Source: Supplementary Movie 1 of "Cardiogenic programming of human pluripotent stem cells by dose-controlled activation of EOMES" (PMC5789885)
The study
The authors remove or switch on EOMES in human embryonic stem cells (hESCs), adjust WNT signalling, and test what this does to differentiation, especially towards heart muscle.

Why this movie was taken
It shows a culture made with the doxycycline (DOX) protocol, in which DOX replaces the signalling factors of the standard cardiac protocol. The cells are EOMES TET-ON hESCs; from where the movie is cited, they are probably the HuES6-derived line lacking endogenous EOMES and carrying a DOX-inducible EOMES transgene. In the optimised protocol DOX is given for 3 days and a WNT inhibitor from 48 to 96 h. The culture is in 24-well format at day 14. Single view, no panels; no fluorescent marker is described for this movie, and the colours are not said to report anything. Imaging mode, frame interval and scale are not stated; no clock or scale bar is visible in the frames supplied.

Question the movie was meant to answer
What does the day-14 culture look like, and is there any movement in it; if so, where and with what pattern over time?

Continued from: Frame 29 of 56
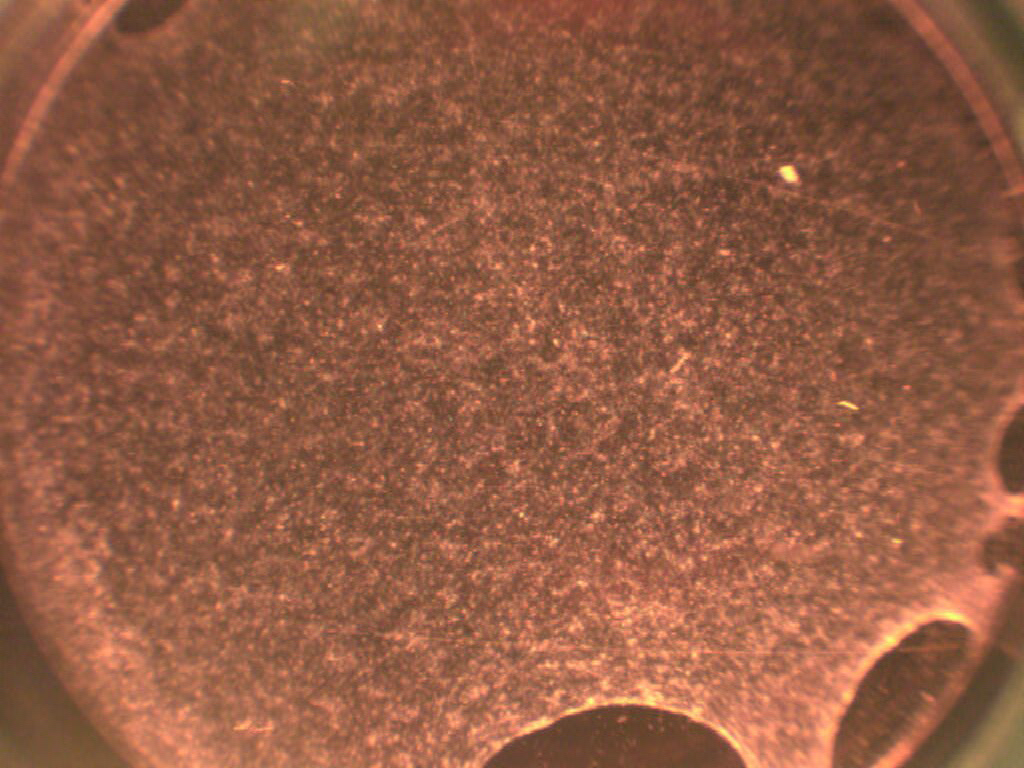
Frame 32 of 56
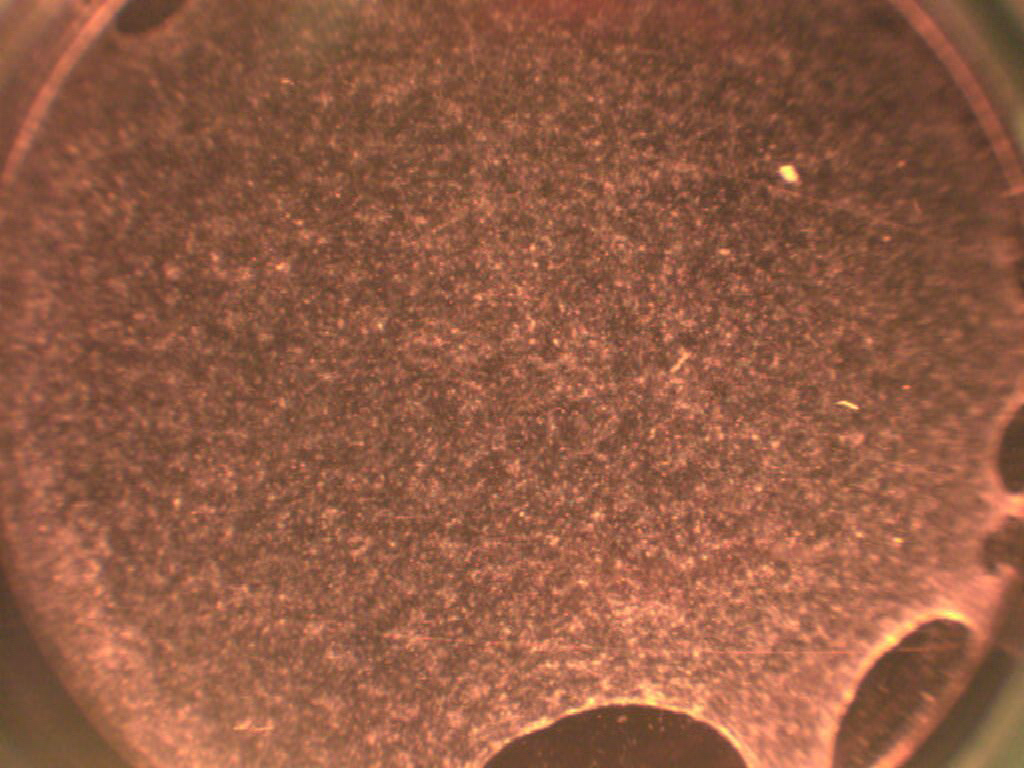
The neck between the two large gaps is carried back toward the middle of the well for the second time, covering nearly its full travel within three frames. The side of the second gap shifts with it, so free edges do take part in the beat and the rims are not too stiff to move.

Beside the wave's centre the tissue has begun to shorten again. The stretched band round it forms a hook that turns in the same sense as before, open toward the thicker wall band, so the pattern keeps its handedness from one beat to the next. A random flicker or a chance pacemaker would not be expected to repeat this shape in the same place. The likeliest reading is a spiral wave held near one spot, perhaps because coupling or cell alignment is uneven there. The border with the thicker band marks the weak side of the wave, and shortening is fainter in that direction.

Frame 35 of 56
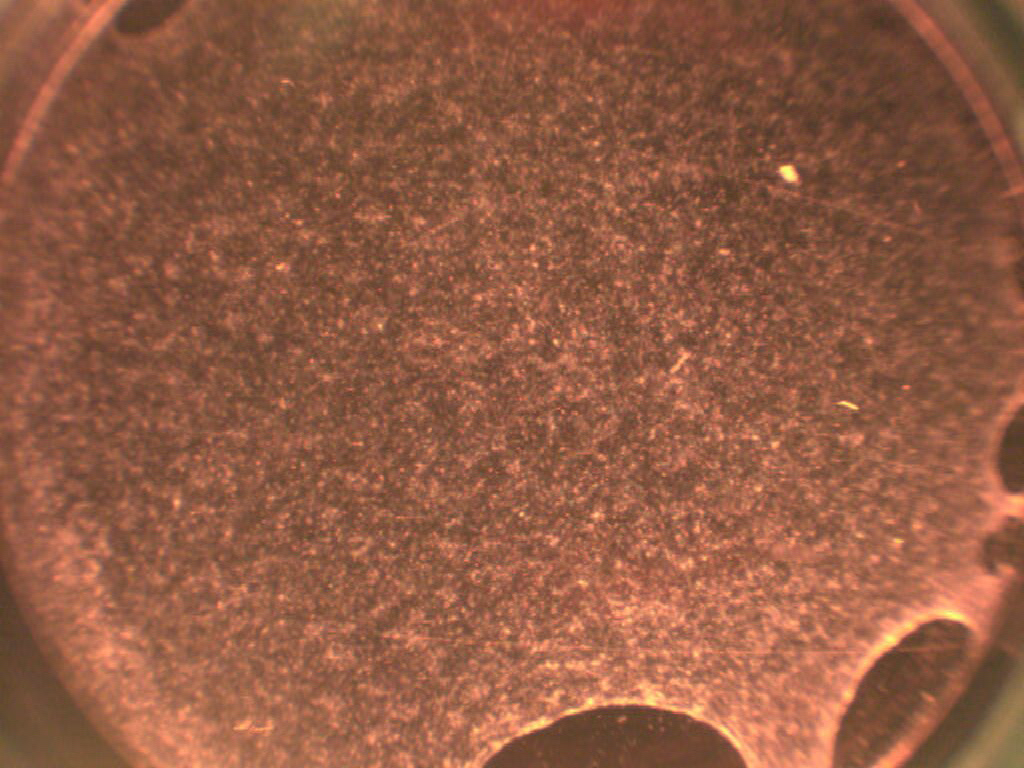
The neck between the two large gaps turns round near frame 34, 18 frames after it last did so, which gives the sheet a beat that can be counted in frames. Shortening beside the wave's centre is brief this time: it starts near frame 31 and is fading by the end of this stretch, where the earlier one lasted about twice as long. The front released before it keeps moving outward.

Short and long contractions at one site need not mean a failing muscle. A wave that comes round early meets cells that have pumped back less calcium and recovered fewer channels, so they fire more briefly. The left part of the largest gap's rim behaves differently again: it has crept toward the wall until about frame 33 and now moves back. That slow swing does not follow the 18-frame beat, and it may be the summed pull of the irregular waves beside it.

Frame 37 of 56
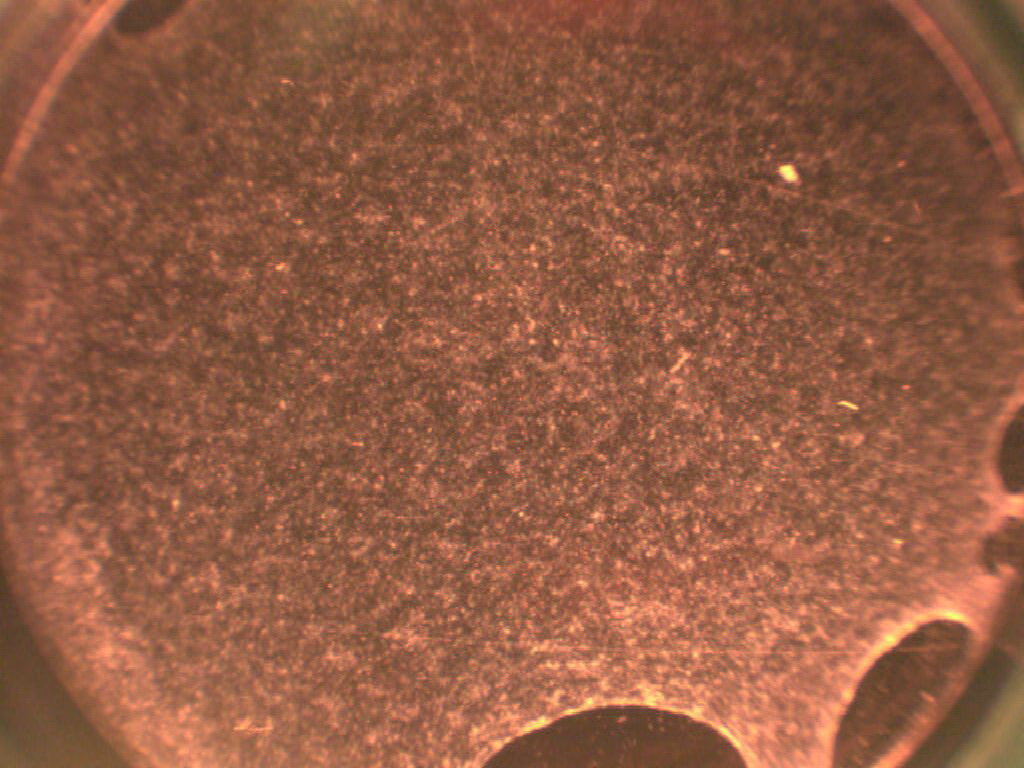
The neck between the two large gaps starts back toward the wall, and beside the wave's centre the tissue is stretched again as the end of the band curls in. The next front follows the last by about 13 frames, so the hook is turning faster than it did earlier.

The fronts move through the sheet by roughly a hundredth of the well's width per frame, about 0.15 mm if the well is standard. Other stem-cell-derived heart sheets conduct at about 3.5 to 20 cm per second (PMC10373292), which would need a high frame rate to look like this. At ordinary video rates the present wave would travel below 1 cm per second. Close to the core of a re-entrant wave in sheets of atrial-like cells from hESCs, conduction has been measured at about 1 cm per second (PMC5509676), so slow, curved fronts are plausible here. The frame interval is unknown, so the real speed stays open.

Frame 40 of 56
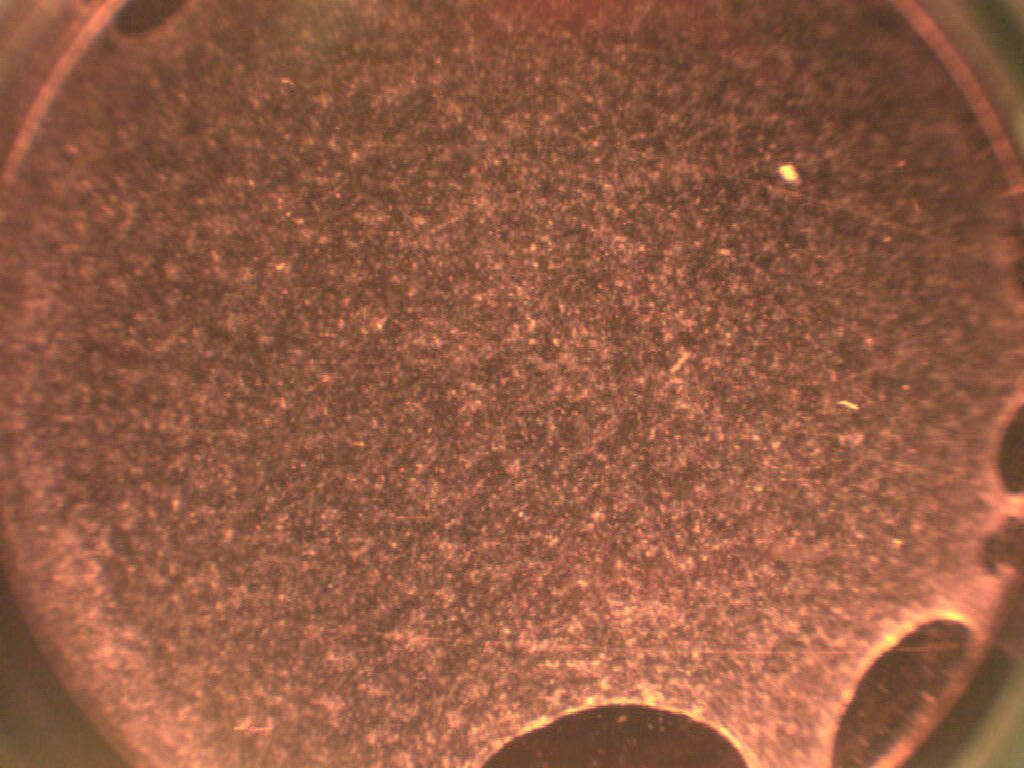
The neck between the two large gaps slides toward the wall for the third time in the movie. At the wave's centre the stretch has again become a spot, set inside a ring of shortening that is moving outward, much as it was near frame 26. The cycle at the centre now takes about 14 frames, against about 18 in the neck.

This is a clear return of the tissue to an earlier arrangement, as expected when calcium is pumped back and titin helps the sarcomeres lengthen between beats. The two rhythms also explain why grain patterns in the interior do not simply repeat from one beat to the next: cells near the centre are pulled by their own wave and by neighbours at another stage. Fast, irregular turning beside a steadier rhythm elsewhere is what a spiral wave and a separate source would give, although strain alone cannot show which one leads.

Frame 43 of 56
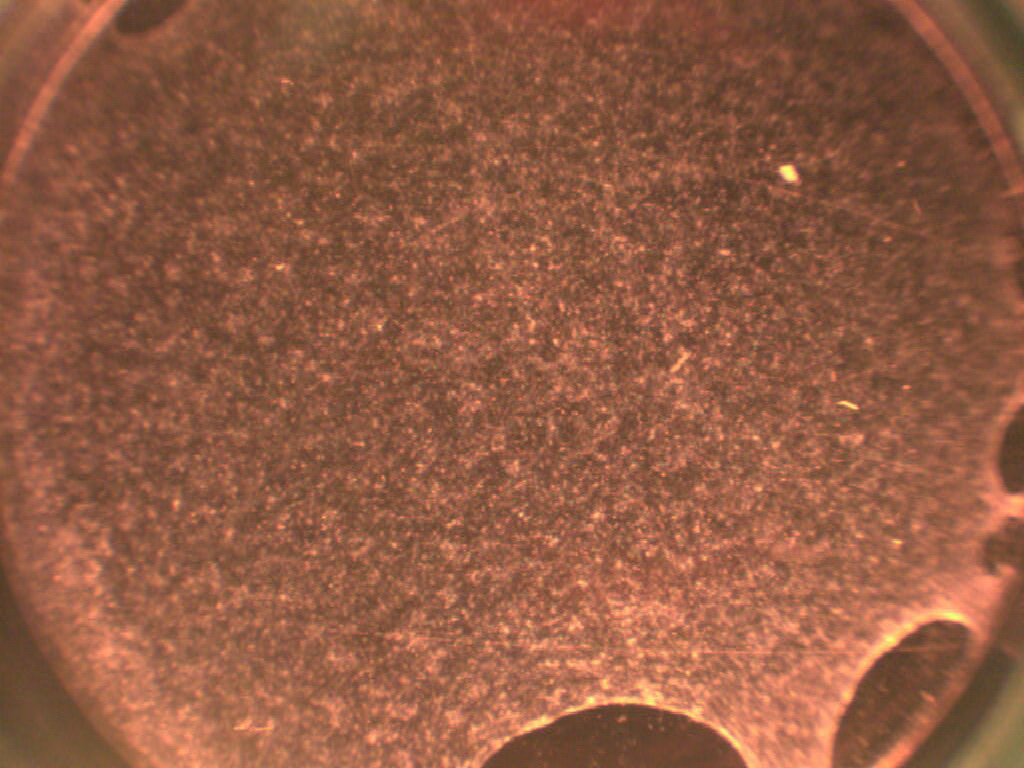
The neck between the two large gaps arrives at the wall-ward end of its travel, near where it stood around frames 7 and 25. On the far side of the well, toward the wall with the small side gaps, the tissue shortens near frame 43, following earlier peaks near frames 7 and 25. That side keeps an even cycle of about 18 frames.

Beside the wave's centre, the spot of stretch lengthens into a hook and moves outward, and shortening follows behind it. The step-like redrawing of fine grain in this region comes from the file's compression, but it carries along a displacement that builds before and after it. So the timing of the beat can be read from the movement of larger clusters and free edges, even where single grains seem to jump. Activity is continuous: at no point since the first frames has the whole sheet been at rest.

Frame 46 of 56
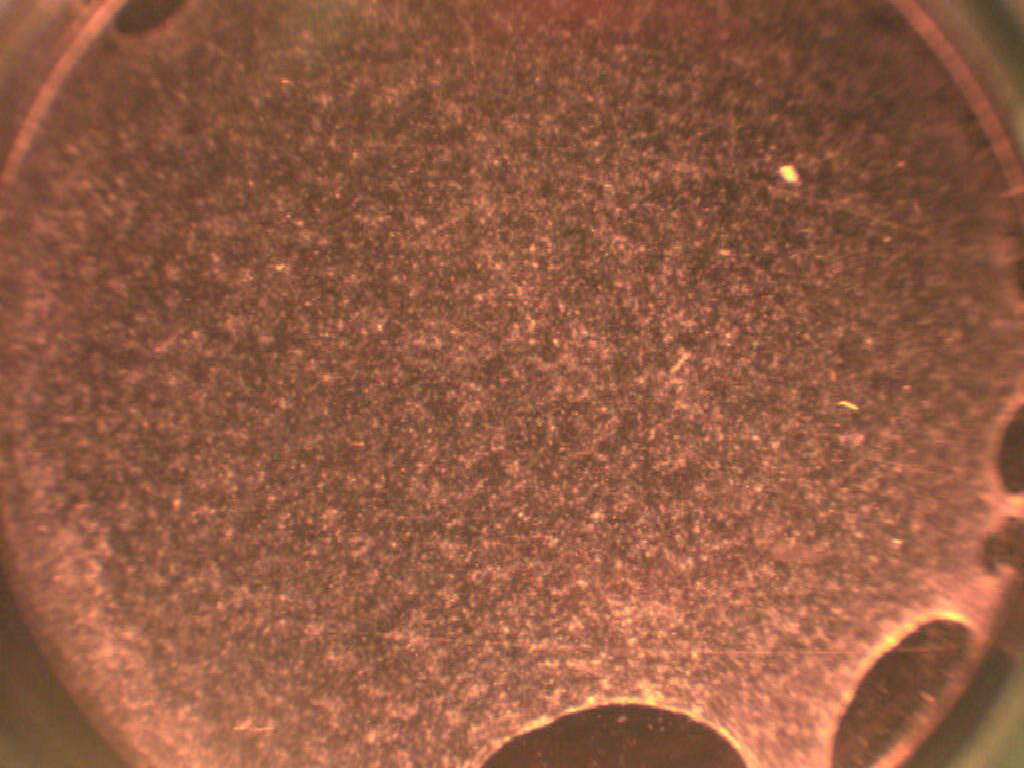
The neck between the two large gaps pauses at the wall-ward end of its travel and starts to give way. Beside the wave's centre, between the largest gap and the thicker wall band, the cells shorten again and the stretched front ahead of them forms the same hook, turning the same way as before. This is the third time the shape has recurred in the same place.

A lasting spiral of this kind is self-sustaining: each lap of excitation returns to cells that have just recovered, so it can override slower pacemaker cells nearby. Re-entry also arises spontaneously in other cultured heart-cell sheets, including neonatal rat cells on glass (PMC4452796). Strain lags voltage and spreads passively, so the exact path of excitation cannot be drawn from this, but a rhythm, a direction and a centre are all visible in the movement of the tissue.

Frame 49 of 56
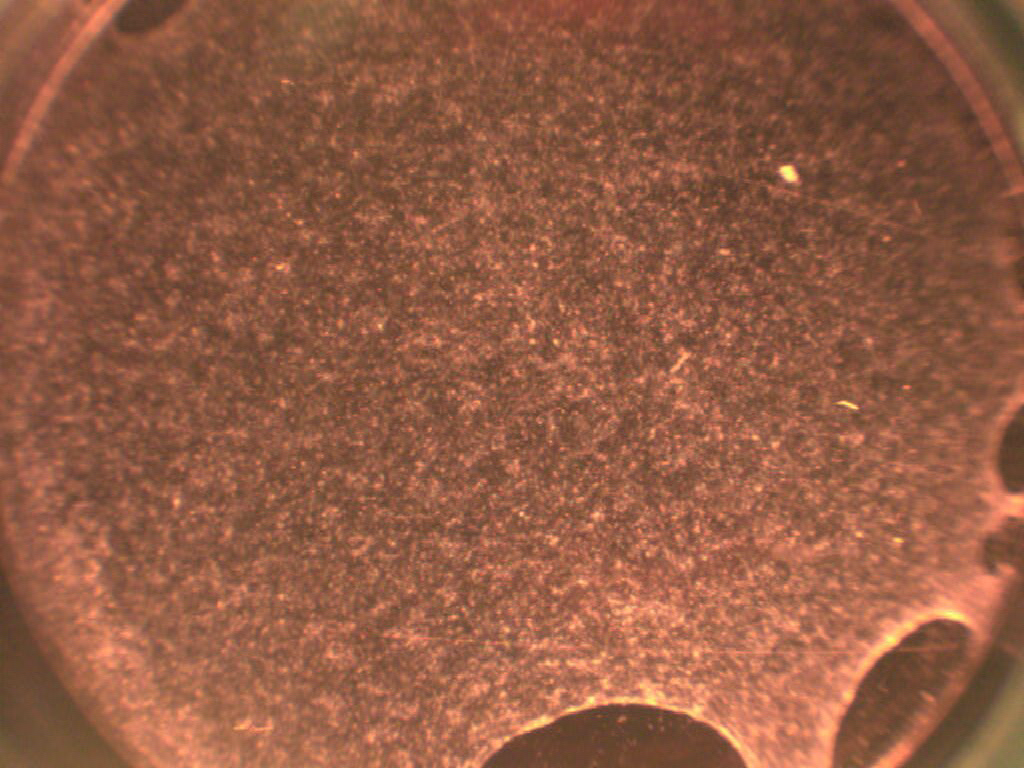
The neck between the two large gaps is pulled back toward the middle of the well for the third time, again in a few frames. Beside the wave's centre, shortening reaches its peak and the stretched front ahead of it opens into a broad curve, open toward the thicker wall band.

The size of the stroke hardly changes from beat to beat in the neck, whereas near the centre both the length and the depth of shortening vary. Cells in the neck have free edges on both sides, so a pull moves them as a strip. Cells in the interior are held by neighbours all round and by the plastic, and turn much of their force into tension. At day 14, stem-cell-derived cardiomyocytes typically also have sparse, poorly aligned myofibrils, so small strokes do not by themselves mean that few cells are beating.

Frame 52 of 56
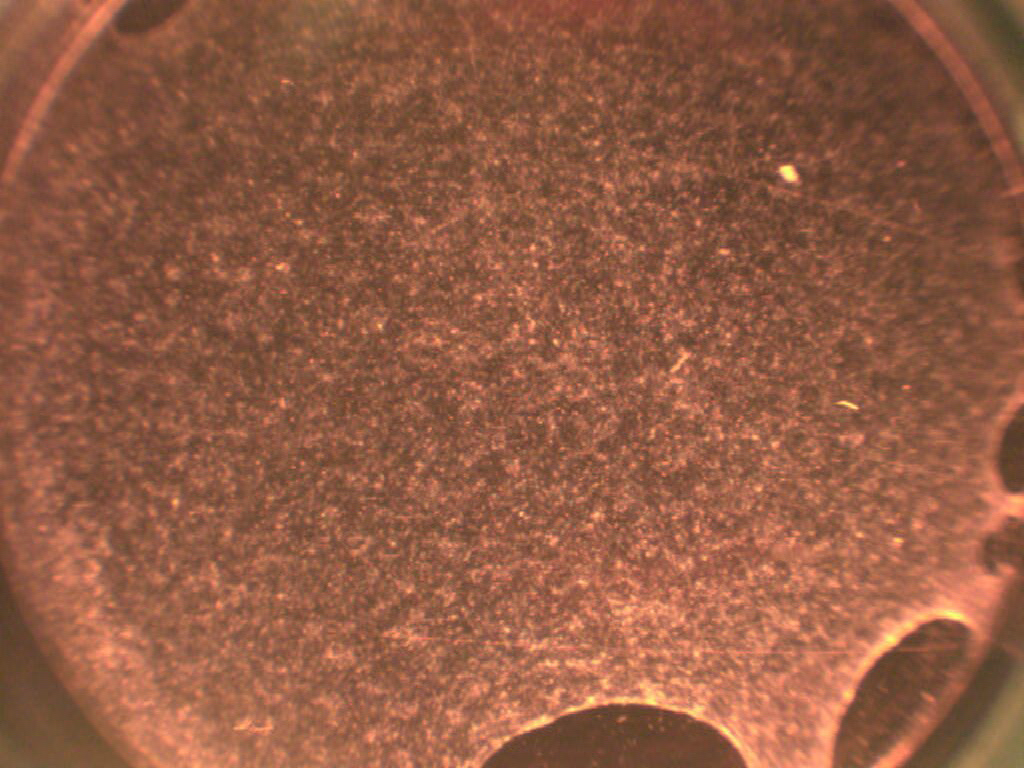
The neck between the two large gaps reaches its farthest point toward the middle of the well near frame 52, after doing so near frames 16 and 34. Three turning points spaced 18 frames apart make a steady beat for that part of the sheet. At the wave's centre the free end of the stretched front curls clockwise into the middle once more, which is where the last laps began.

The left part of the largest gap's rim has kept moving away from the wall since about frame 33, by about two thousandths of the well's width, while the part facing the neck only swings to and fro. The gap is thus being pulled slightly wider on the side nearest the spiral. This could be sustained tension from frequent beats there, with too little time to relax between them, or a slow give in the attachment; the stretch is too short to tell.

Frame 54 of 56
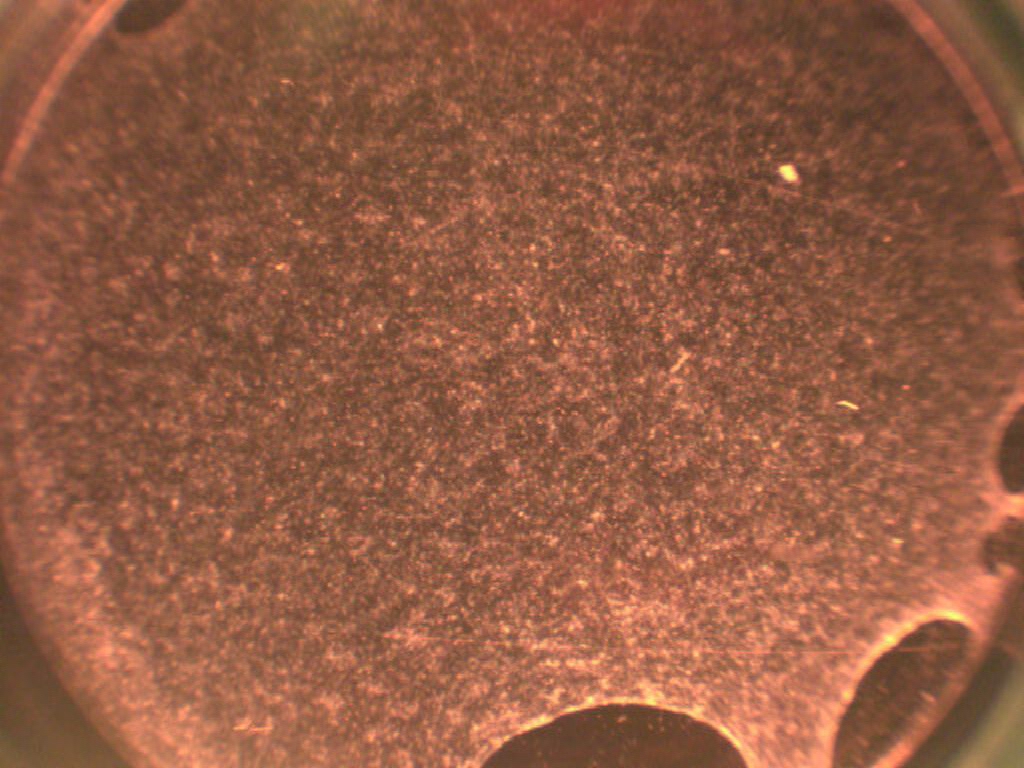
The neck between the two large gaps has just turned and starts toward the wall, and the tissue beside the wave's centre is stretched again. This is the fourth time a stretched front has formed at the centre: earlier ones were launched near frames 3, 26 and 39. The intervals, about 23 frames and then 13 to 14, show that the spiral region quickened after its long early contraction.

A wave that turns faster leaves cells less time to recover, so its beats should become shorter and shallower, as the later contractions near the centre were. The wider sheet does not quicken with it: across the well, the cycle stays close to 18 frames. Waves meeting along a line between the two areas would keep each region to its own rhythm. The large grain change in the last step is partly a redrawn image, but the motion beneath it began earlier.

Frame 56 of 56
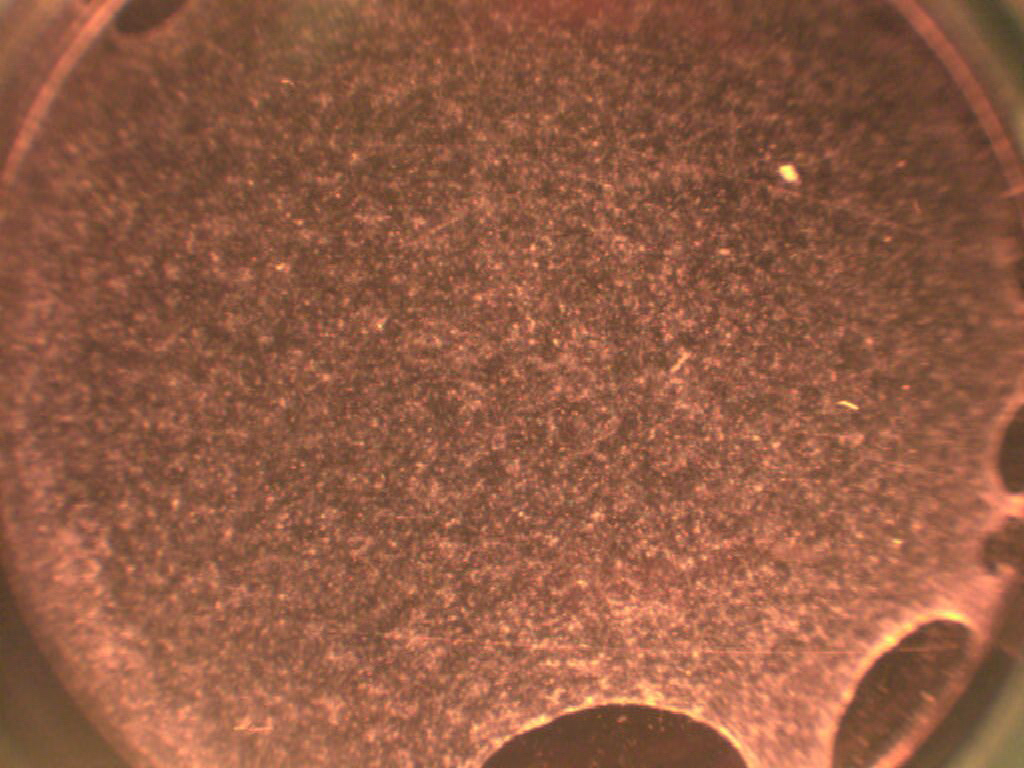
The sheet is still beating when the movie ends: the neck between the two large gaps is moving toward the wall again, and a new front is leaving the wave's centre. The tissue never comes to rest as a whole.

Across the movie, contraction spreads through the sheet as waves. One set leaves a centre between the largest gap and the thicker wall band, with a hooked front that keeps turning clockwise; another comes from near the opposite edge of the well, and the two meet in between. Most of the sheet repeats about every 18 frames, while the hooked centre is less regular. Rhythmic, travelling shortening with release strongly supports a coupled layer of cardiomyocytes after EOMES induction, and the hook suggests re-entry as the driver on its side. Voltage or calcium imaging would test re-entry, and troponin staining would confirm how many cells are heart muscle. The rate in beats per minute cannot be given, because the frame interval is unknown.

